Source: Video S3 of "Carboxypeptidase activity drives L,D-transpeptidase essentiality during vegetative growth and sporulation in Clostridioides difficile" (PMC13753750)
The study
The authors work on peptidoglycan crosslinking in the anaerobic, rod-shaped gut bacterium Clostridioides difficile. Crosslinks are made by penicillin-binding proteins, which need pentapeptide donors, and by L,D-transpeptidases (LDTs), which need tetrapeptide donors. They delete genes for D-alanyl-D-alanine carboxypeptidases, enzymes that can trim pentapeptides to tetrapeptides, and genes for LDTs, and examine the mutants.

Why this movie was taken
It is one of four time-lapse movies comparing strains during active growth: wild type R20291, an LDT depletion strain, ΔdacAC, and ΔdacAC lacking all LDTs. This one shows ΔdacAC, which lacks the carboxypeptidase genes dacA and dacC but keeps its LDT genes. Cells were subcultured in TY broth for about 1 h, then sealed anaerobically on a TY 1% agarose pad at 37°C. Single panel, phase contrast, no fluorescent marker. Images were taken every 5 min for about 6 h; the clock at top left reads 0:00:23 in the first frame and 6:01:23 in the last. Scale bar 10 µm.

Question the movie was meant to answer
How do cells without dacA and dacC grow, and what are their shape and integrity over time?

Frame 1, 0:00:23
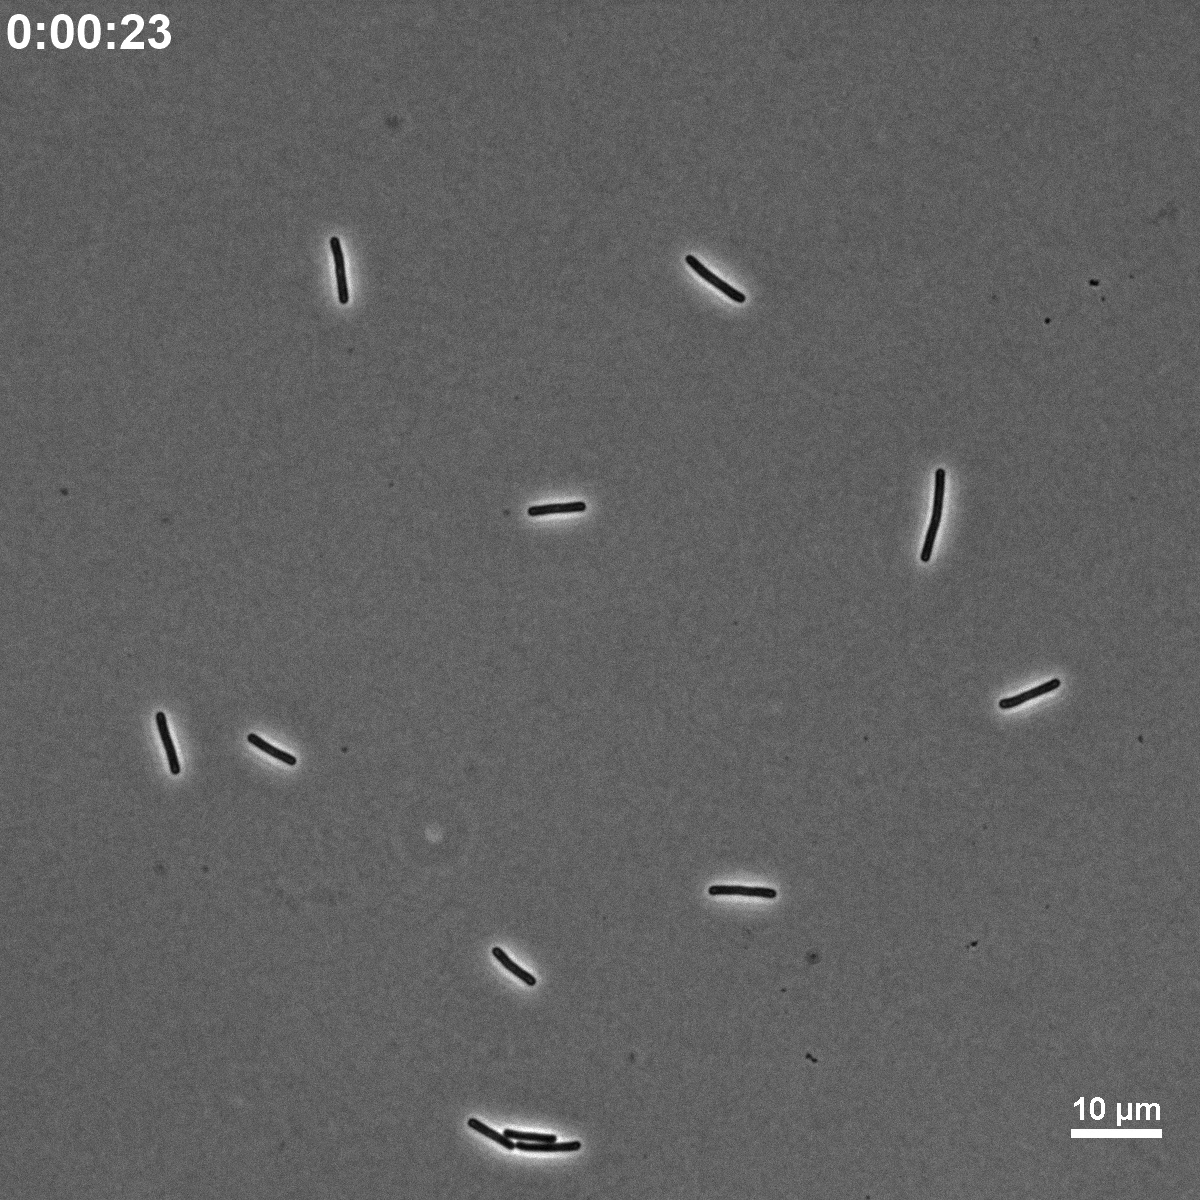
Each of these *C. difficile* rods is held in shape by a peptidoglycan wall that resists turgor and must be cut and extended as the cell elongates, then built across the middle to divide. Two enzyme classes crosslink that wall: penicillin-binding proteins make 4-3 links from pentapeptide donors, and LDTs make 3-3 links from tetrapeptides. Other work shows that 3-3 links predominate in this species, which is unusual. DacA and DacC can remove the terminal D-alanine that separates the two donors, so losing both should leave more pentapeptide for the PBPs and less tetrapeptide for the LDTs, which are still present here. The movie tests whether such a cell can still elongate, divide and hold together; residual trimming by other enzymes could soften the effect.

At the start, the mutant looks intact. The twelve or so cells are uniformly phase-dark, meaning they retain dense cytoplasm, and none is a pale ghost or visibly bulging. They are smooth rods of even width, roughly 5–10 µm long, some gently curved. The longest is probably closest to dividing, though no constriction is clear. Most lie alone; three touch end to end or side by side, perhaps recent siblings. One frame cannot show growth rate, and phase contrast cannot report crosslink type.

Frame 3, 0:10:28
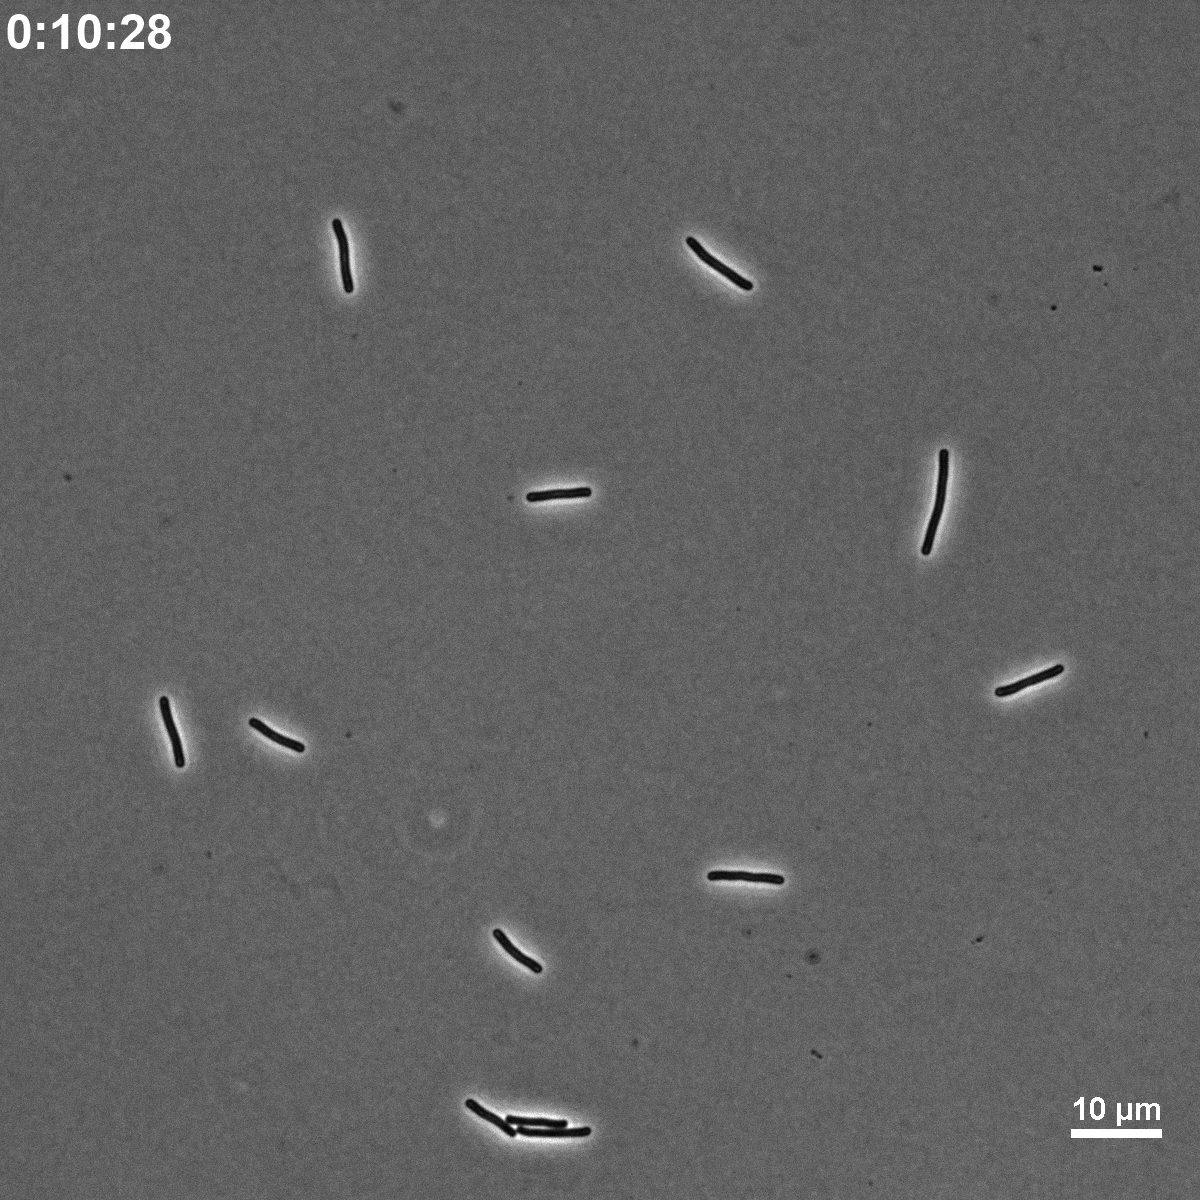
The mutant is already growing at a steady pace. All twelve rods lengthen by about 15% in ten minutes, with similar gains in each five-minute step, and the longest goes from about 10.5 to 12 µm. If that continued, length would double in roughly 50 minutes, though ten minutes gives only a rough estimate. There is no obvious lag on the pad, as expected for cells taken from actively growing broth.

The rods gain length without visibly widening. Cleavage of old wall and insertion of new crosslinked material must therefore still be balanced along the cell, so losing DacA and DacC does not block elongation. PBPs probably supply crosslinks from the pentapeptide, perhaps alongside LDTs using tetrapeptide made by other enzymes; phase contrast cannot apportion them. A few rods look slightly more bent or wavy, but too little to call a shape defect. All stay phase-dark, with no lysis, and none has clearly divided, including the longest.

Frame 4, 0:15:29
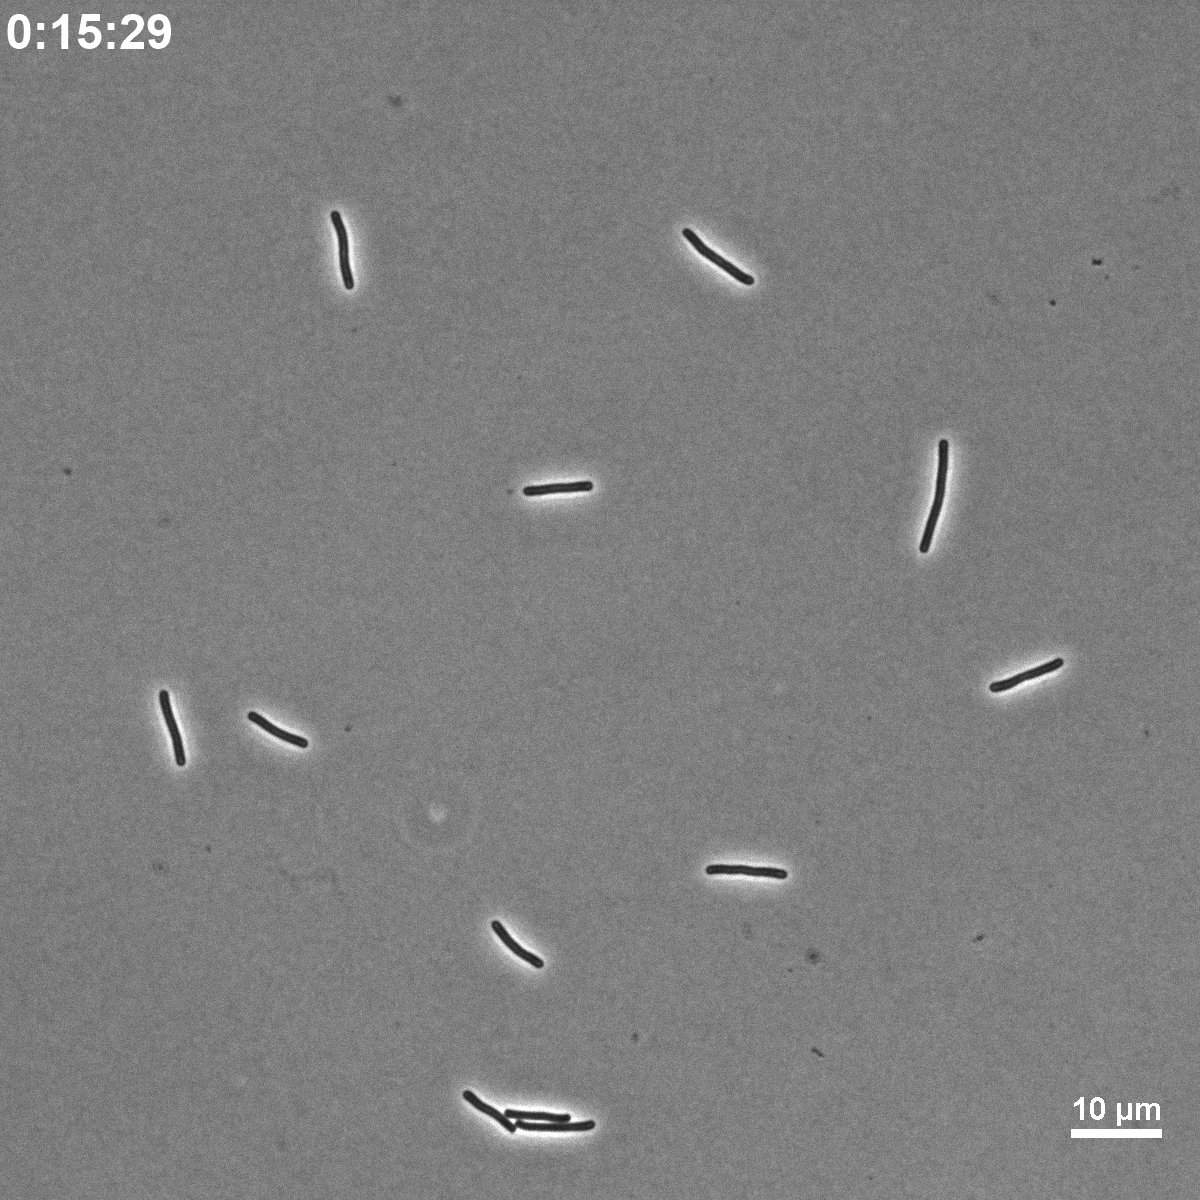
The mutant keeps elongating at the same pace. Each rod adds roughly 6–7% to its length in this five-minute step, and the longest reaches about 13 µm, which still fits a doubling time near 50 minutes. Proportional growth in short and long rods alike suggests that wall synthesis scales with the existing cell, though phase contrast cannot show where new material goes in. Width stays even and existing bends are largely kept, so the wall still holds its rod shape.

There are still twelve cells and no clear constriction, even in the longest. That is not yet evidence of a division defect: fifteen minutes is well short of one doubling, and a Gram-positive cell can build a septum before its outline pinches in. The rods look slightly paler only because the whole field brightened; none has lysed or lost its dense cytoplasm.

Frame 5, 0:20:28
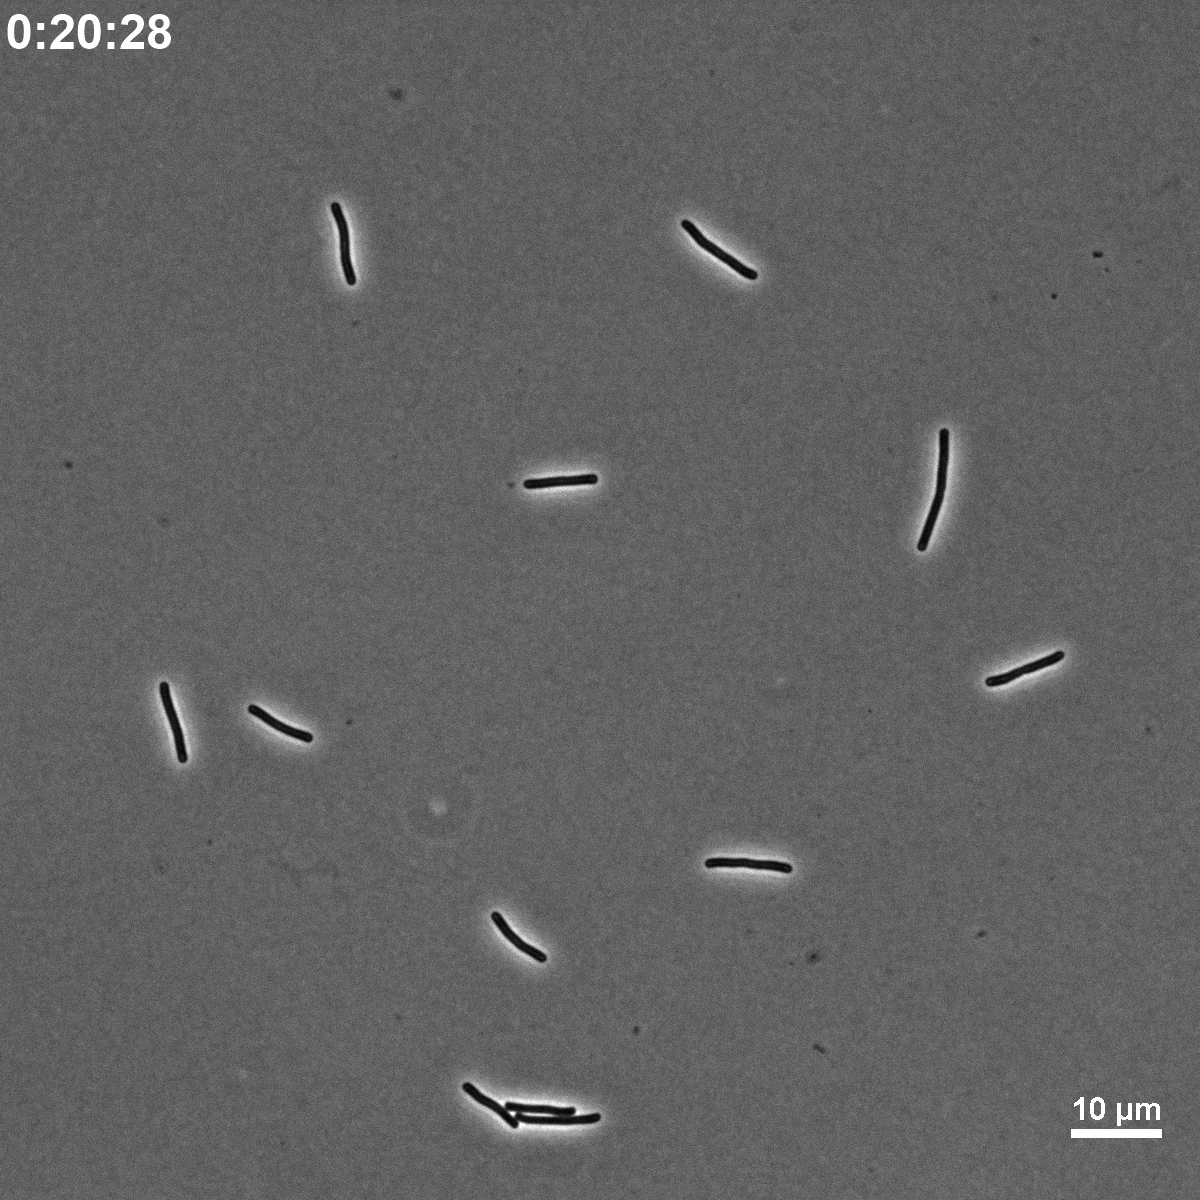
The mutant continues balanced, roughly exponential elongation, now through twenty minutes. Most rods gain another 6–9% in this interval, and the longest reaches about 14 µm from 10.5 µm at the start, which fits a doubling time of about 45–50 minutes. The short rods also keep pace in proportion to their length. Wall synthesis and the metabolism that feeds it are therefore not visibly running down without DacA and DacC.

The longest cell now bends more distinctly near its middle. This could be a future division site acting as a hinge, or uneven drag from the agarose as the cell extends; without a constriction or gap there, I can't call it a septum. The three touching rods lengthen alongside one another without buckling.

There are still twelve cells, with even width and no bulging or lysis. The rods look darker along with the whole field, so this is not a change in their cytoplasm.

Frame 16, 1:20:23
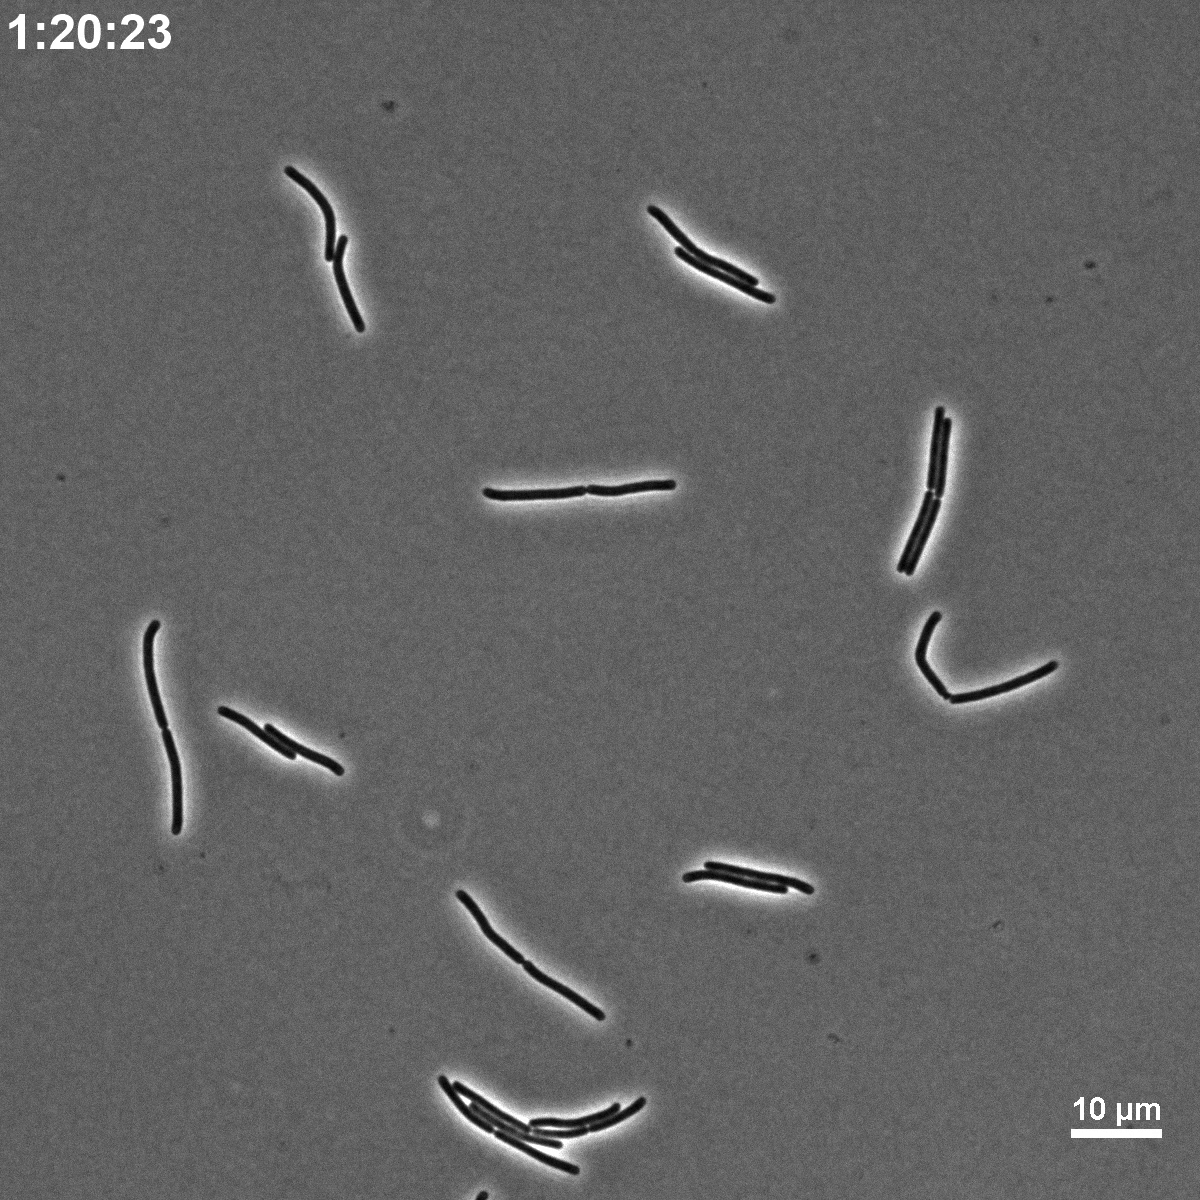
The mutant completes its cell cycle: every isolated rod has divided, and the cluster of three now holds at least six cells. Septation therefore works without DacA and DacC. The longest cell constricted first, at about 0:30 and at the bend noted earlier, so that bend probably was its division site. Its daughters have since divided too, making four cells. Shorter rods divided later, at roughly 12–17 µm.

Individual lineages gained about 2.7-fold in total length in this hour, a doubling time near 40–42 minutes, slightly faster than I estimated.

Many sisters slide past each other until they lie side by side, so their septal wall has been split by hydrolases. Others stay end to end. Probably growth against agarose drag pushes released poles past one another. One cell curved sharply near one end before dividing, and a daughter keeps that bend. Otherwise width stays even, and no cell bulges or lyses.

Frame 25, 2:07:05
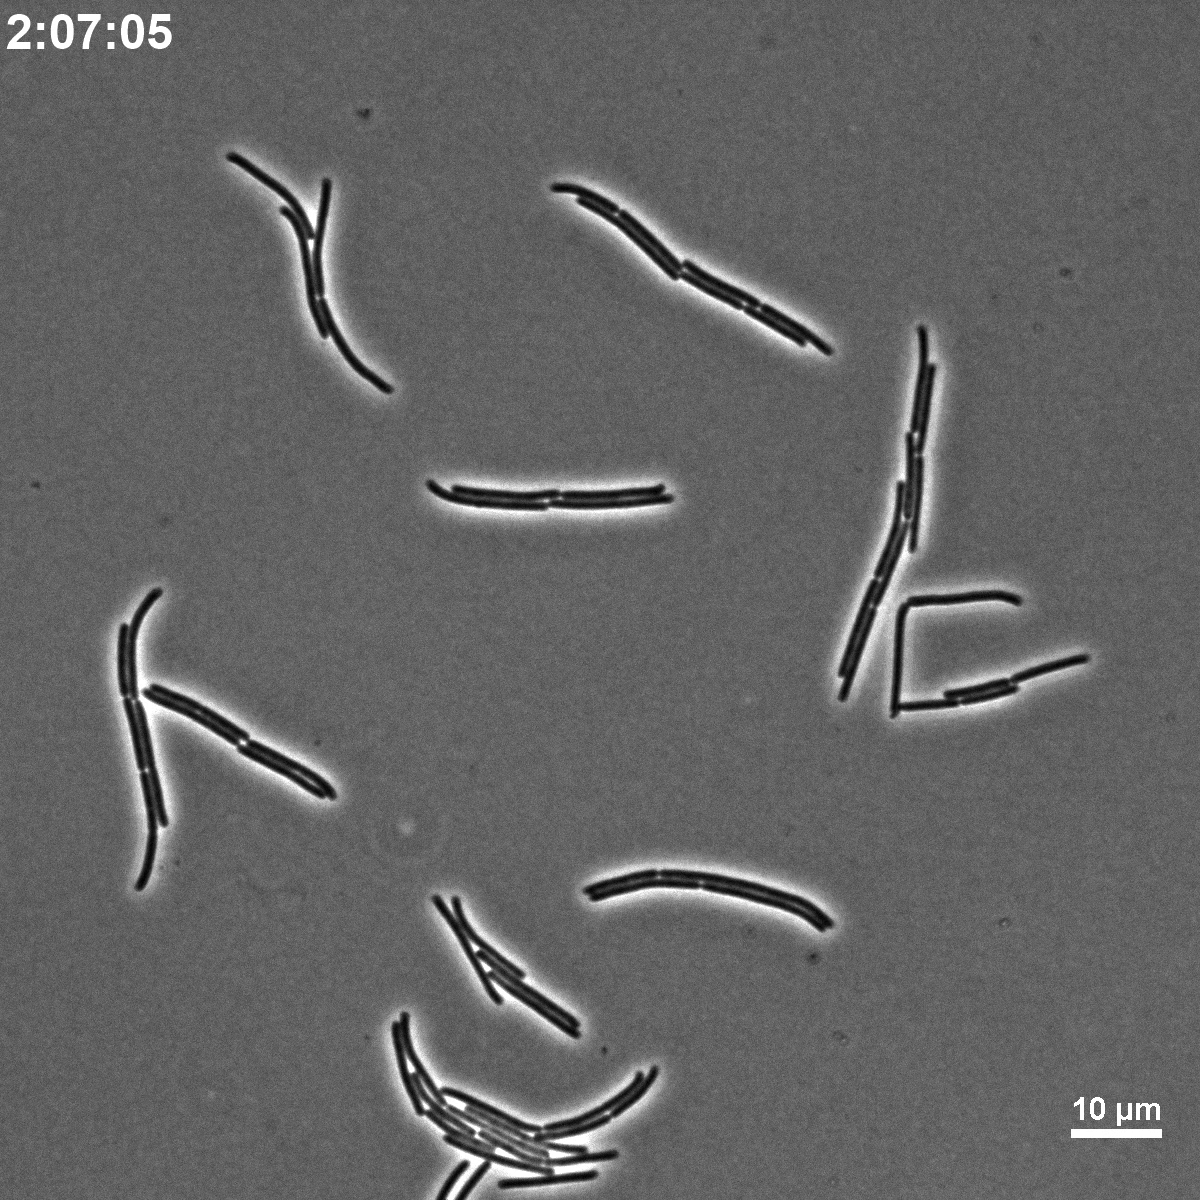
The mutant goes through at least one more round of growth and division with no sign of slowing. Isolated lineages gain about 2.2- to 2.4-fold in total length in 47 minutes, a doubling time near 40 minutes, much as in the previous hour. The central pair shows that sliding and division overlap: its sisters begin to slip past each other at about 1:25, each divides by about 1:47 while only about half overlapped, and the four cells lie fully side by side only by about 2:00. Faster lineages have reached about eight, through divisions that are not synchronised. Septum building and sister separation therefore keep pace with elongation, without filaments accumulating.

The bent daughter now forms nearly a right angle with two arms of roughly 12 µm. Its corner is probably a midcell septum acting as a hinge, as in the earlier bent cell, but I see no clear gap, so a lasting kink in the wall remains possible.

Widths stay even and I see no lysis. Greyer cells within the crowded cluster probably reflect overlapping phase halos rather than lost cytoplasm.

